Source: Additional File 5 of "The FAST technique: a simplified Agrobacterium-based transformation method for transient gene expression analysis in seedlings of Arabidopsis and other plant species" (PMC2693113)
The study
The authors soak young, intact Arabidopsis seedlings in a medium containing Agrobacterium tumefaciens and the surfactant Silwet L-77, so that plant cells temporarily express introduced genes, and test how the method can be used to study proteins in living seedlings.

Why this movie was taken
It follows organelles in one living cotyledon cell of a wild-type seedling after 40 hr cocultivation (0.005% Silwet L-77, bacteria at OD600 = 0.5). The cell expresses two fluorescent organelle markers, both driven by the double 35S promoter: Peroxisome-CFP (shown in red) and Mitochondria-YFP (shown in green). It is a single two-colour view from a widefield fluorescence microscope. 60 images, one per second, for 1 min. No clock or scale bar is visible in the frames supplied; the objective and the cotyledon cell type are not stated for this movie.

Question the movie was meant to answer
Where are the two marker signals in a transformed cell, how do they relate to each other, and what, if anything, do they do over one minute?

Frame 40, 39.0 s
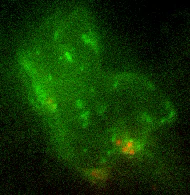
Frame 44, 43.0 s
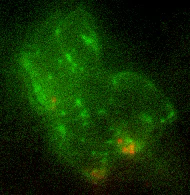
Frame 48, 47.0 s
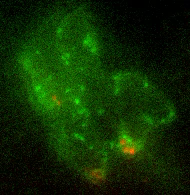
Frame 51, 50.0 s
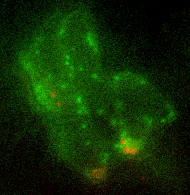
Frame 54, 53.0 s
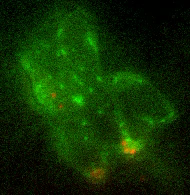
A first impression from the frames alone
Mitochondria switch to a more mobile state in part of the cell. Seen: mitochondria mostly realign locally until about 38 s. From 39-43 s many separate spots and streaks appear and travel through the middle and lower cell, with runs reaching several percent of the cell's length per second. The notes measured a fall in the three-second pattern correlation from about 0.68 to about 0.5. The right lobe's tip and upper left margin keep their pattern, which argues against stage drift or a whole-cell focus jump. Established: in plant cells, mitochondria usually move on actin through myosin XI. Inference: motor activity, organelle-motor attachment or the actin tracks changed locally within a few seconds. The delay after imaging starts makes a response to excitation light a real candidate; a spontaneous burst or a local focus change is also possible.

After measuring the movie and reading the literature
Quiet mitochondria start travelling midway through the movie
In one seedling-leaf cell, many mitochondria that had mostly stayed put began to travel from about 39 seconds, first in a lower strand and then in the upper and middle cell, while those at two edges stayed nearly still.

This is one event in one cell, with no second movie. The tests that would name its cause (varied light with a dark interval, z-stacks, an actin marker, motor or actin inhibition) cannot be run here. Nearly simultaneous onset was tested and failed.

For most of the first 38 s mitochondria sit along the edges, in a central group and beside a peroxisome cluster. Then spots leave, short rods cross the lower cell, and organelles stream between centre and cluster. The three-second pattern correlation in the middle and lower cell falls from 0.74 to 0.53, breaking at frame 39. Pixels changing beyond five noise SD rise from 15 to 134 per frame; a synthetic static movie gives almost none.

In nine non-overlapping boxes, four show a rise of at least 1.4 fold that beats an autocorrelated null: strand (frame 40), middle and top (46) and lobe middle (52). Lower left has only a brief burst; two boxes fail the null; upper-left margin and lobe tip stay level. The tighter onset I first found came from overlapping boxes.

Drift is at most 0.1 pixel. Static contrast and the width of 26 persistent spots (2.26 v 2.31 pixels) hold, so a focus jump fails. Arrival of some mitochondria from other depths cannot be excluded.

Several results weaken the word "switch". Movement was also present early, then nearly stopped, then built up. Spot turnover late (33 of 83 lost) barely exceeds that at the start (29 of 81) or just before the change (28 of 84). Stationary spots left about twice as often late (22/61 v 11/65), but a longer template gives p=0.07. Two long runs preceded the change; one late rod was faster, too few to compare speeds. Peroxisomes give no clear answer: some travelled before, one moved more after.

The likeliest cause, inferred, is ordinary intermittent actomyosin motility with neighbours sharing tracks or flow. Runs, pauses and wide heterogeneity are known for plant mitochondria. The regional rises coincide more than shifted series do, but the boxes share travelling organelles, so this shows coupling, not a signal. A light response stays open: seedlings came from darkness.

The paper reports vigorous movement only, and its organelle figures are stills. The nearest work opened, PMC13680970, describes runs, pauses and coupling between organelles. What is left as new is one regional rise in one cell, of a familiar kind.

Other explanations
1. Response to excitation light or imaging stress, about 0.17. For: delayed onset under repeated exposure; seedlings cocultivated in darkness; light listed as a stimulus of organelle movement; a reference title in PMC7154820 says light acts within seconds in Vallisneria (title only). Against: early activity before the quiet period; two edges spared. Test needed: varied dose and dark interval; cannot be run here.
2. Mitochondria or a strand entering the focal plane, about 0.10. For: single widefield plane; gains slightly exceed losses late (39 v 33), as they also do in quiet windows. Against: stationary spots leave; persistent-spot width and contrast are flat. Test needed: z-stack; cannot be run.
3. Stage drift, bleaching, noise or edited frames as main cause, about 0.01: checks speak against.
4. Mechanical pressure, about 0.02: the published touch response is focal and takes 3-5 min; not tested.

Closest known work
Nearest: PMC13680970 (opened, passages): N. benthamiana mitochondria alternate linear runs and wiggling pauses, and boosted mitochondria affect other organelles. Same: state changes and coupling. What is left as new: one staggered, regional rise within a minute in an Arabidopsis cotyledon cell; not a new mechanism.
PMC13012880 (opened, passages): Arabidopsis peroxisomes and mitochondria imaged together for 1 min; heterogeneous, organelle-specific, altered by high light. Differs: pooled tracks, no onset within a movie in the passages.
PMC8136767 (opened, passages): hypocotyl mitochondria, ballistic and diffusive, speeds spanning an order of magnitude; no onset in the passages.
PMC7935954 (opened, passages): F-actin-dependent directional motion v wiggling in mesophyll.
PMC4591342 (opened, passages): myosin XI/MyoB and streaming; mean organelle velocities 0.6-1.5 um/s.
PMC7154820 (opened, passages): red-light streaming in Vallisneria, scored at 30 min.
PMC2435237 (opened, passages): touch response of cotyledon cells, minutes, focal.
PMC3953408 (opened, but only references returned): mitochondrial turnaround in root hairs, by abstract.

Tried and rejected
Nearest-neighbour tracking: shuffled frames gave as many directed runs as real ones; a stricter version linked different static spots, so no run counts are used. Departure test with a frames 1-35 template (1 before frame 36, 17 after) is biased and replaced by balanced tests. Time-reversed control uninformative (1/36). Overlapping-box onsets of frames 36-43 with bootstrap ignoring autocorrelation are withdrawn for disjoint boxes. An orderly wave is not claimed: only four onset points. Decoupling from peroxisomes is not claimed: few objects, one moved more late. A semi-automatic peak follower for mitochondria failed. No physical speeds: scale unknown. Last literature search refused for quota.

